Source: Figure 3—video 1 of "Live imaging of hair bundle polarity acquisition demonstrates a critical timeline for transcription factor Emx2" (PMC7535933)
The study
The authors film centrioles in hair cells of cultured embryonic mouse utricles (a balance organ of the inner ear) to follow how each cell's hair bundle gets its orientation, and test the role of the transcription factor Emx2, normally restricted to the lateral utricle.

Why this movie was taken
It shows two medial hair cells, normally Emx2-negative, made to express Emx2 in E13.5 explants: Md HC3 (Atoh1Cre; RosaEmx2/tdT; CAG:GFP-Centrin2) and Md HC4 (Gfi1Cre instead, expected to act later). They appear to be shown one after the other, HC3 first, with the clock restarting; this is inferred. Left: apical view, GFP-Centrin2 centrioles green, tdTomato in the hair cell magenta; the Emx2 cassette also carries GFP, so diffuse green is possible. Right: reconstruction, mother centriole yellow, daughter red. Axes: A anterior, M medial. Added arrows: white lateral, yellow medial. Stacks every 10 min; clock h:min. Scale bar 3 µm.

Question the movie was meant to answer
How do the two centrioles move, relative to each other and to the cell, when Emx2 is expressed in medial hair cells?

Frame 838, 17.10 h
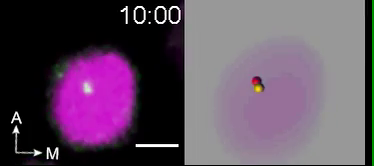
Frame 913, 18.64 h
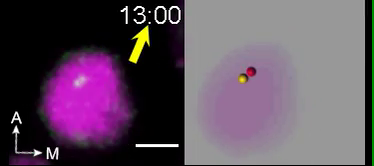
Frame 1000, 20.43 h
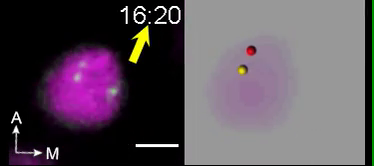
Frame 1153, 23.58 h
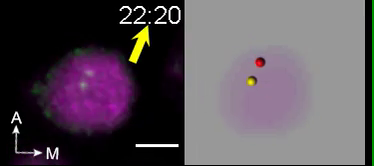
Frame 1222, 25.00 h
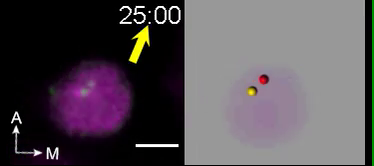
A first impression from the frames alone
The daughter centriole leaves the lateral side through the anterior side and stays there, a quarter turn rather than a reversal. Seen: the daughter is lateral to the mother through most of the first 9 h, moves anterior from about 9:10, flips, then holds medial-anterior from 12:50 and mainly anterior to 25:00, with returning lateral swings. The authors' own arrows point anterior-lateral before and anterior-medial after, roughly at right angles, whereas in HC3 they are opposite. Known: other work with this driver reports reversed bundles. Inference: Emx2 acting late may rotate the pull or cancel only its lateral part, leaving an anterior component that was present all along. The anterior side may be a metastable intermediate on the way to reversal, or this cell's local polarity axis may be tilted.

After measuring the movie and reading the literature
One late-Emx2 hair cell turned only partway
In one hair cell made to express Emx2, the leading (daughter) centriole swung from the lateral to the front side of its partner and stayed there for 12 hours, about a quarter turn, while the partner stayed on the original side; whether this is a stalled reversal, an unfinished one, or a cell whose normal direction was misjudged cannot be told from one cell.

What cannot be settled comes first. Whether this cell stalled, was still turning, or had a tilted axis needs a polarity marker, a later endpoint, or more cells; none is available. The claim below concerns one cell.

A hair cell's bundle forms where its mother centriole settles, with the daughter centriole leading. Medial utricular cells normally send the daughter laterally; Emx2 should send it medially. Md HC4 was given Emx2 by Gfi1Cre and was already laterally oriented at the start.

The description holds. The daughter lay lateral of the mother for nine hours (mean 166 deg; 180 is lateral), drifted anterior from about 6.5 h, overlapped it between about 9.5 and 12.8 h, then stayed anterior to 25 h (mean 72). The turn is 94 deg (78-114), or 61 if counted from the last lateral window. Raw GFP agrees with the rendering and the explant did not rotate. Identity through the overlap rests on the authors' tracking. The mother was lateral of centre in 95% of later frames and the daughter's medial lead shrank: neither centriole completed a reversal.

It is not a rule. Of three lateral-start Emx2 cells measured, one made a quarter turn; HC8 and HC9 turned about 162 and 167 deg, by the posterior side or overlap. HC8 even swung anterior-lateral for hours and returned before reversing. Neither control made a lasting turn of this size, though single frames strayed up to 84 deg. Stills of three further Gfi1Cre cells show oblique arrows, by eye, so partial turns may recur.

One rival is stronger than I first allowed. Control medial cells point posterior-lateral (207-217), so their opposite is anterior-medial, within about 45 deg of where HC4 ended; HC9 also ends anterior-medial. HC4 may therefore have ended nearer its true reversed direction than its drawn arrow implies. Against this, the authors' own lateral arrow for HC4 points anterior-lateral.

The paper plots the oblique trajectory and arrow (Fig 3H, 3I) but words it as lateral-to-medial and scores cells in two classes without angles. The nearest work reported 180 deg reversal with this driver at E18.5 and some misoriented cells when Emx2 was induced later. I favour a partial reversal, slow or stalled, at about even odds. That Emx2 cancelled only the lateral pull is untested. What is left as new is small: the example cell for 'lateral to medial' is, by pair angle, a partial turn. The published coordinates and the 39 scored Gfi1Cre cells could show how common that is.

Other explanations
1. Local axis: anterior-medial is this cell's true reversed direction, or nearly so (about 30%). For: control medial cells HC1 and HC2 point posterior-lateral (means 217 and 207), whose opposite is about 27-37, only 35-45 deg from HC4's end at 72. HC4 itself pointed to 212 at 5-6.5 h. HC9 also ends anterior-medial (49 in the image, about 60 after its compass tilt, by eye), and HC3 ends anterior of its arrow. The paper warns that orientation varies by region. Against: the authors' white arrow for HC4 is anterior-lateral (148), whose opposite is 328, and the nine-hour mean was 166.
2. Anterior waypoint, or Emx2 cancelling only the lateral pull (about 10%). For: an anterior component preceded the turn (141 at 6.5-9 h). Against: HC8 and HC9 turn by the posterior side or by overlap; in stills HC7 goes posteriorly, HC6 anteriorly. HC8 was anterior-lateral (121-124) at 9-15 h but returned to 169 before reversing, so an anterior swing need not lead to reversal.
3. Identity swap during overlap, 9.5-12.8 h (about 5%). The raw data cannot exclude it. Weak evidence against: the MC-labelled spot is brighter before (DC/MC 0.88-0.95) and after (0.78-0.81), but at 0-5 h they were equal (1.01).
4. Ordinary wander (about 4%). Control single frames deviate up to 63 and 84 deg and 3-h means up to 39, but 12-h means only to about 21. Two controls only.
5. Rotation or rendering (about 1%): excluded as far as tested.

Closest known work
PMC5388538 (Jiang 2017, passages opened), nearest: Gfi1Cre;RosaEmx2 medial bundles about 180 deg reversed at E18.5; late-induced Emx2 (Sox2CreER, E15.5/16.5) gives normal, misoriented and reversed kinocilia. Same: medial utricle and non-180 outcomes of late Emx2. Differs: fixed tissue, another driver. What is left as new is only a measured live pair-angle trace of one cell.
PMC8129141 (passages opened): EMX2-GPR156-Gαi drives 180 deg reversal; gpr156-mutant neuromasts have rare 90 or 180 deg outliers. Differs: loss of function, fish, fixed.
PMC7535933 (source, opened): plots this cell, words it as medial reversal.
PMC13245905 (not opened; abstract opening): misoriented auditory cells later correct.

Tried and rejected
First loose tracker failed on missing spheres, replaced. Explant rotation rejected with a neighbour. Brightness test for identity swap: weak, inconclusive. 'Always turns through the anterior side' rejected: HC8 and HC9 (measured) and HC7 (still) do not, HC6 does; HC5 not judged. My earlier statement that HC8 never pauses anteriorly was too strong: it was anterior-lateral at 9-15 h, then returned lateral. HC8 and HC9 cell-centred numbers were not relied on (outline late, HC8 rendering scale jumps); their MC position comes from Fig 5 and frames. HC5-7 arrows and compass tilts are by eye. Not run: lateral-cell and nocodazole movies; polarity-axis and endpoint tests are impossible here.

